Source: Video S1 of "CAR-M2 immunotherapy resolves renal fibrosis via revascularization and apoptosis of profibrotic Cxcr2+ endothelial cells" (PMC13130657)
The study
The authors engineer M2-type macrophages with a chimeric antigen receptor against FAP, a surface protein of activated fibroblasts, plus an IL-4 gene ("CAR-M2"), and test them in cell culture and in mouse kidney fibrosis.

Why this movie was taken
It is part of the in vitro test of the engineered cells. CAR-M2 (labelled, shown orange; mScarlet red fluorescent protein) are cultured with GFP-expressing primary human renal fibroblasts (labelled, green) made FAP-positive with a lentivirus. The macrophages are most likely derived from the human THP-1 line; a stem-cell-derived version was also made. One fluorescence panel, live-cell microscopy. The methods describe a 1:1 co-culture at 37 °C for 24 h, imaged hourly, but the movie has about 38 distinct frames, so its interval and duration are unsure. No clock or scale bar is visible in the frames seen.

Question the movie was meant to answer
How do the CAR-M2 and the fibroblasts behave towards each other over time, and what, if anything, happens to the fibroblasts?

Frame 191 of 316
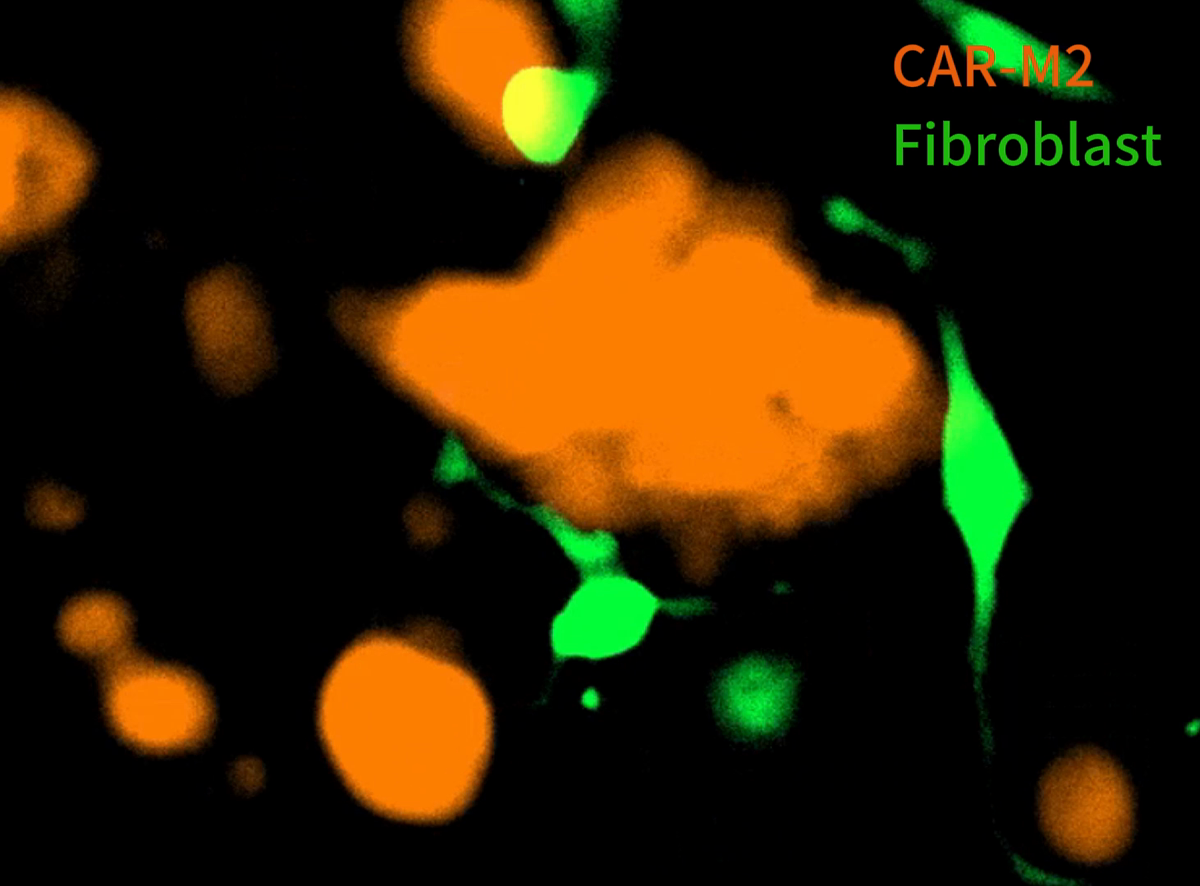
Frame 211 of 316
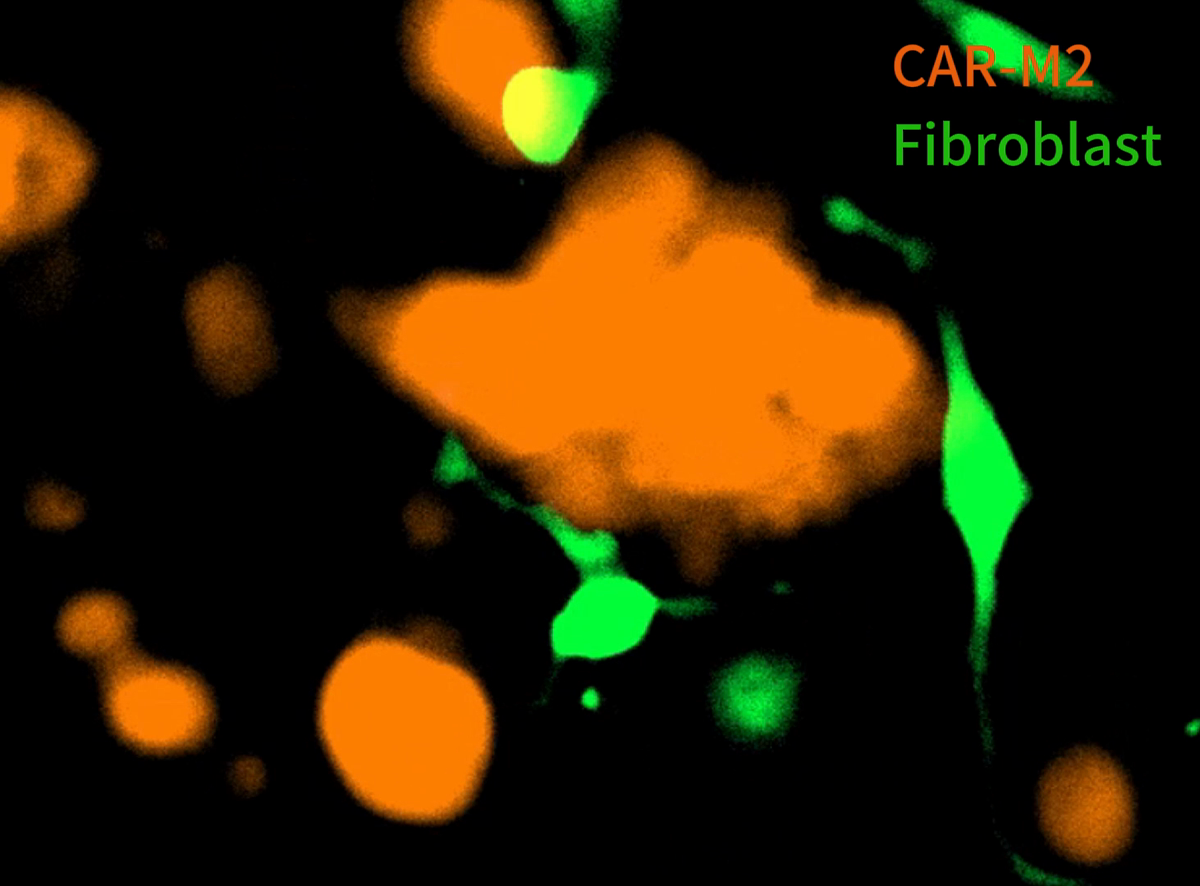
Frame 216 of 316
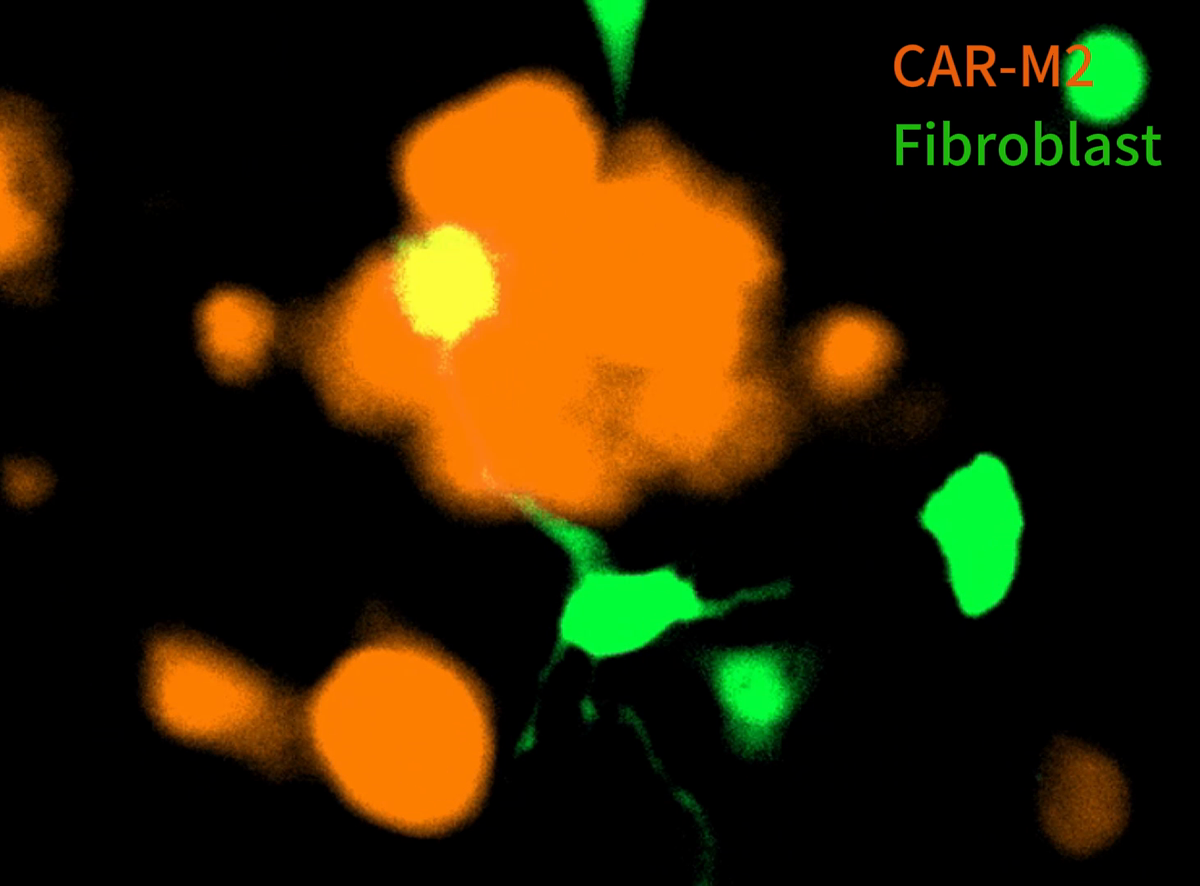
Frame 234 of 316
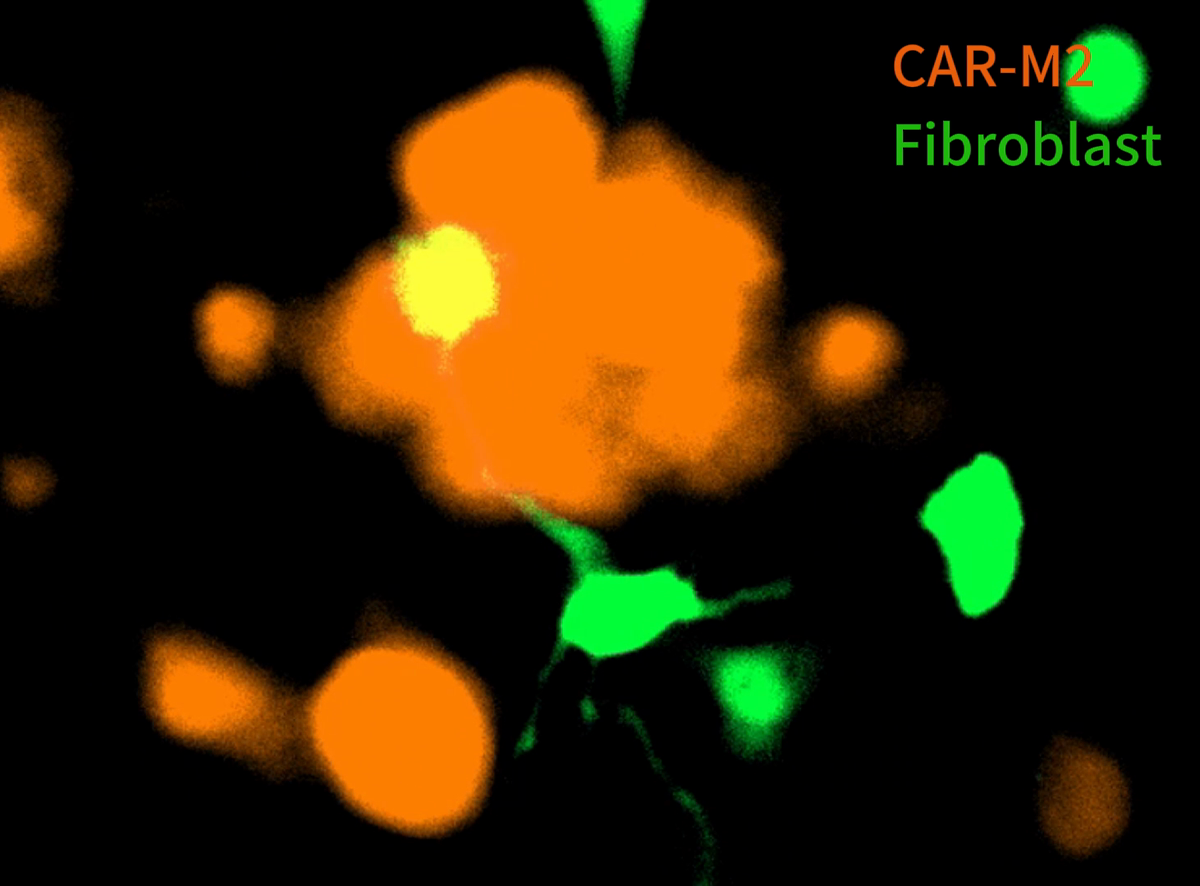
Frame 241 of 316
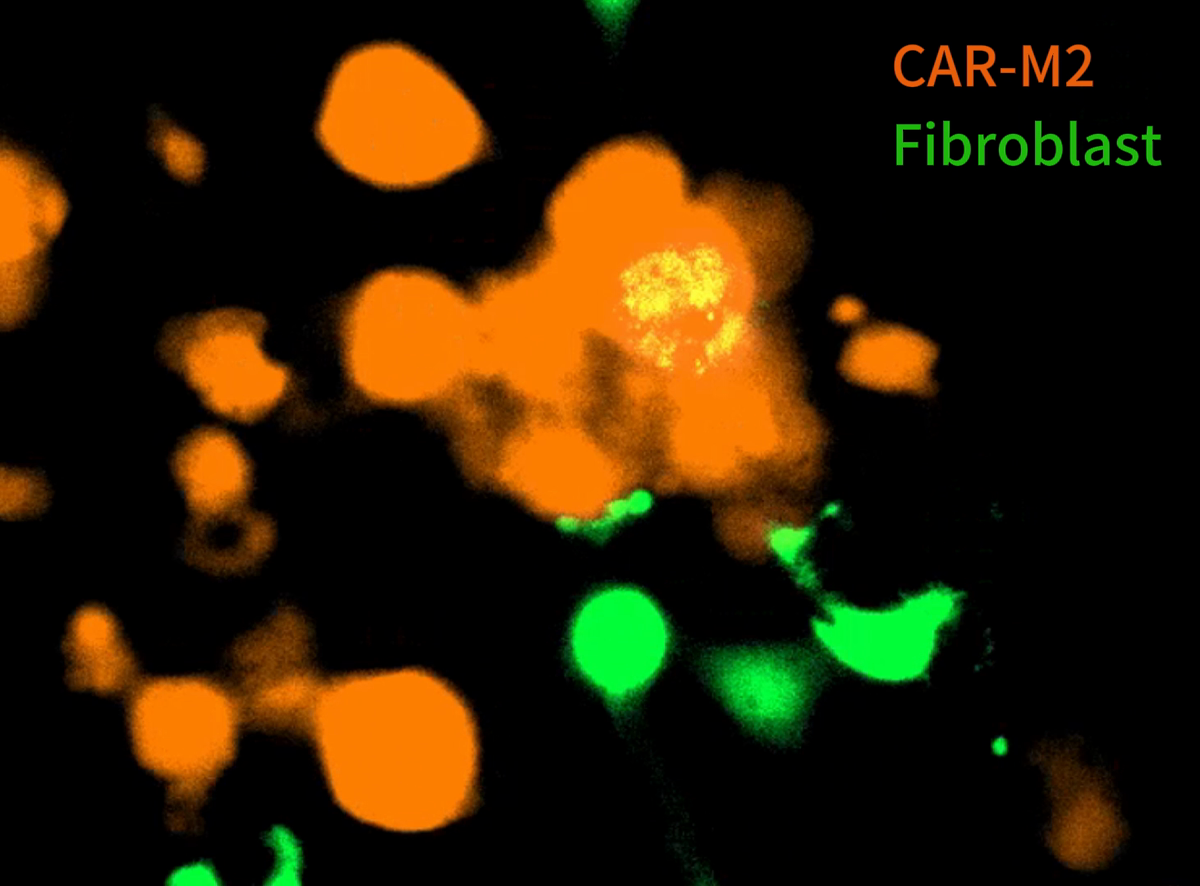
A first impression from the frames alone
Half-overlap, near-full overlap, granules, then no GFP: a possible carry-in and digestion series. Seen: an upper rounded fibroblast half overlaps a macrophage at 191; a GFP body lies almost wholly in the cluster outline at 216; a mottled GFP mass lies on the cluster's other side at 241; none remains at 266. Inference: a macrophage may have seized a fibroblast, carried it into the group and degraded it there. Against this: no cup is seen, the 216 body is tethered outside, its position jumps between images, and the 241 grains are bright although acid would be expected to dim GFP. The 241 mass keeps one round, cell-sized outline with a GFP-poor area, which also suits an apoptotic fibroblast breaking up in place.

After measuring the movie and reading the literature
Fibroblast overlaps macrophage cluster, turns grainy, then vanishes
One series of four stills, labelled two hours apart in the paper, shows a green fibroblast body overlapping engineered macrophages, a grainy green mass, then no green; the paper already prints them as phagocytosis, and neither uptake nor digestion can be shown from them, because in the companion movie overlap can reverse and fibroblasts also vanish away from macrophages.

What could not be tested comes first. Uptake, digestion and cause of death need depth, a membrane marker, and caspase or lysosome reporters; none is present, and no control movie is supplied. The one test I could run, whether fibroblasts disappear preferentially at macrophages, gave no clear answer.

What is seen: one series of four stills. In the blue channel, which isolates GFP from the orange overlay, a rounded fibroblast body half covers a macrophage at 191, a GFP body lies wholly on the cluster at 216, a grainy round mass lies elsewhere on it at 241, and almost no GFP remains there at 266, while fibroblasts outside stay visible. Summed GFP signal falls little between 216 and 241 (619k to 568k, clipped display), then goes in one step. A faint thread at 216 leads towards a fibroblast outside, breaking above a smoothed blue value of 10. The bodies shift by 193 and 244 px between stills, so that they are one cell is inferred.

The companion movie has 95 time points. Three of 16 overlap windows viewed clearly show an identifiable fibroblast separating again from a macrophage; many others are too crowded to judge, and one body was lost while partly overlapping. One episode is a close parallel: overlap, return to the edge, fragmentation, loss. Of 38 candidate losses, 8 were in contact with macrophages (21%, against 17% of all observations) and 22 were well away; about 15 of those 22 look real. Most showed no fragmentation first, which weakens an apoptosis reading, and the detector under-counts losses inside clusters, which weakens any argument against engulfment.

I therefore hold break-up of a fibroblast at or in the cluster, with the macrophage role open, at about 50%; capture, carry-in and digestion at about 30%; different cells at about 15%; artefact at about 5%. The grains lying inside a round orange outline count for uptake. Retained brightness, absence of a cup and the thread count against simple swallowing and acid digestion.

The paper already prints these images as Figure 1I, labelled 0, 2, 4 and 6 h, as phagocytosis, and reports greater fibroblast reduction with the CAR and FAP. Resolved whole-cell eating by CAR macrophages is known (PMC6008046), as is engulfment followed by death (PMC5617392). Little is left as new: a caution, from one series and one companion movie, that overlap followed by GFP loss does not by itself show engulfment.

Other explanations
1. Carry-in, whole-cell engulfment and digestion (first reader; engulfment is also the authors' reading): about 30%. For: n=1 series in which a macrophage and a GFP body both appear to join the cluster, then grains in a macrophage outline, then loss; 8 of 38 mmc3 losses were in contact, and the detector under-counts losses in crowded clusters. Against: no cup; faint thread to a fibroblast outside; 193 and 244 px shifts; GFP still bright at 241 although acid should dim it (established knowledge); no depth information.
2. The bodies are different cells: about 15%. For: a round GFP cell at (1105,77) at 216 is gone by 241; the thread may make the 216 body part of the lower fibroblast. Against: that round cell would need to move 478 px.
3. Bleed-through, display or focus artefact: about 5%. Against: the blue readout separates the channels. GFP below the display floor at 266 is not excluded.

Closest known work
Nearest: PMC13130657 (opened; the source) prints the same images as phagocytosis. Left as new: only the details of thread, retained GFP signal at 241 and loss in one interval, in one case. PMC6008046 (opened, passages): CAR-P macrophages imaged at 5 min; whole-cell eating of Raji cells infrequent (2 per 100 macrophages in 4-8 h; 6 with tandem receptor), nibbling common; same kind of event, different target, far better resolved. PMC5617392 (opened, passages): 150 s imaging of live lymphoblasts engulfed and then dying; antibody-driven, with a viability dye. PMC11219683 (opened, passages): CD147 CAR-M, hourly imaging for 24 h; similar assay, cancer cells. PMC13229182 (opened, passages): FAP CAR macrophages and FAP+ stellate cells, liver. PMC7612538 (not opened, abstract opening only): reporter separating apoptosis from corpse clearance.

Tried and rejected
- Linking the bodies by motion: shifts exceed those of the two followed fibroblasts.
- First tracker in mmc3: 11 of 92 track ends touched a macrophage versus 16% of observations; includes merges and divisions. Six far ends inspected: 4 losses, 1 living pair, 1 blebbing cell that persisted. Replaced by the stricter detector of a check (38 losses, 8 in contact, no clear enrichment). It also still includes false losses, and its 40 px clear zone under-counts losses inside clusters, which is bias against engulfment.
- Overlap outcomes in mmc3: 33 detector fragments, 16 windows viewed, some overlapping. Clear simple re-emergence of an identifiable fibroblast in 3 (ov5, rows 3 and 4). Against reversibility: ov6 was lost while partly overlapping (a non-overlapping neighbour also went). The crowded ones do not allow identity, so no overall rate.
- Blue as GFP readout in mmc3: unsuitable.

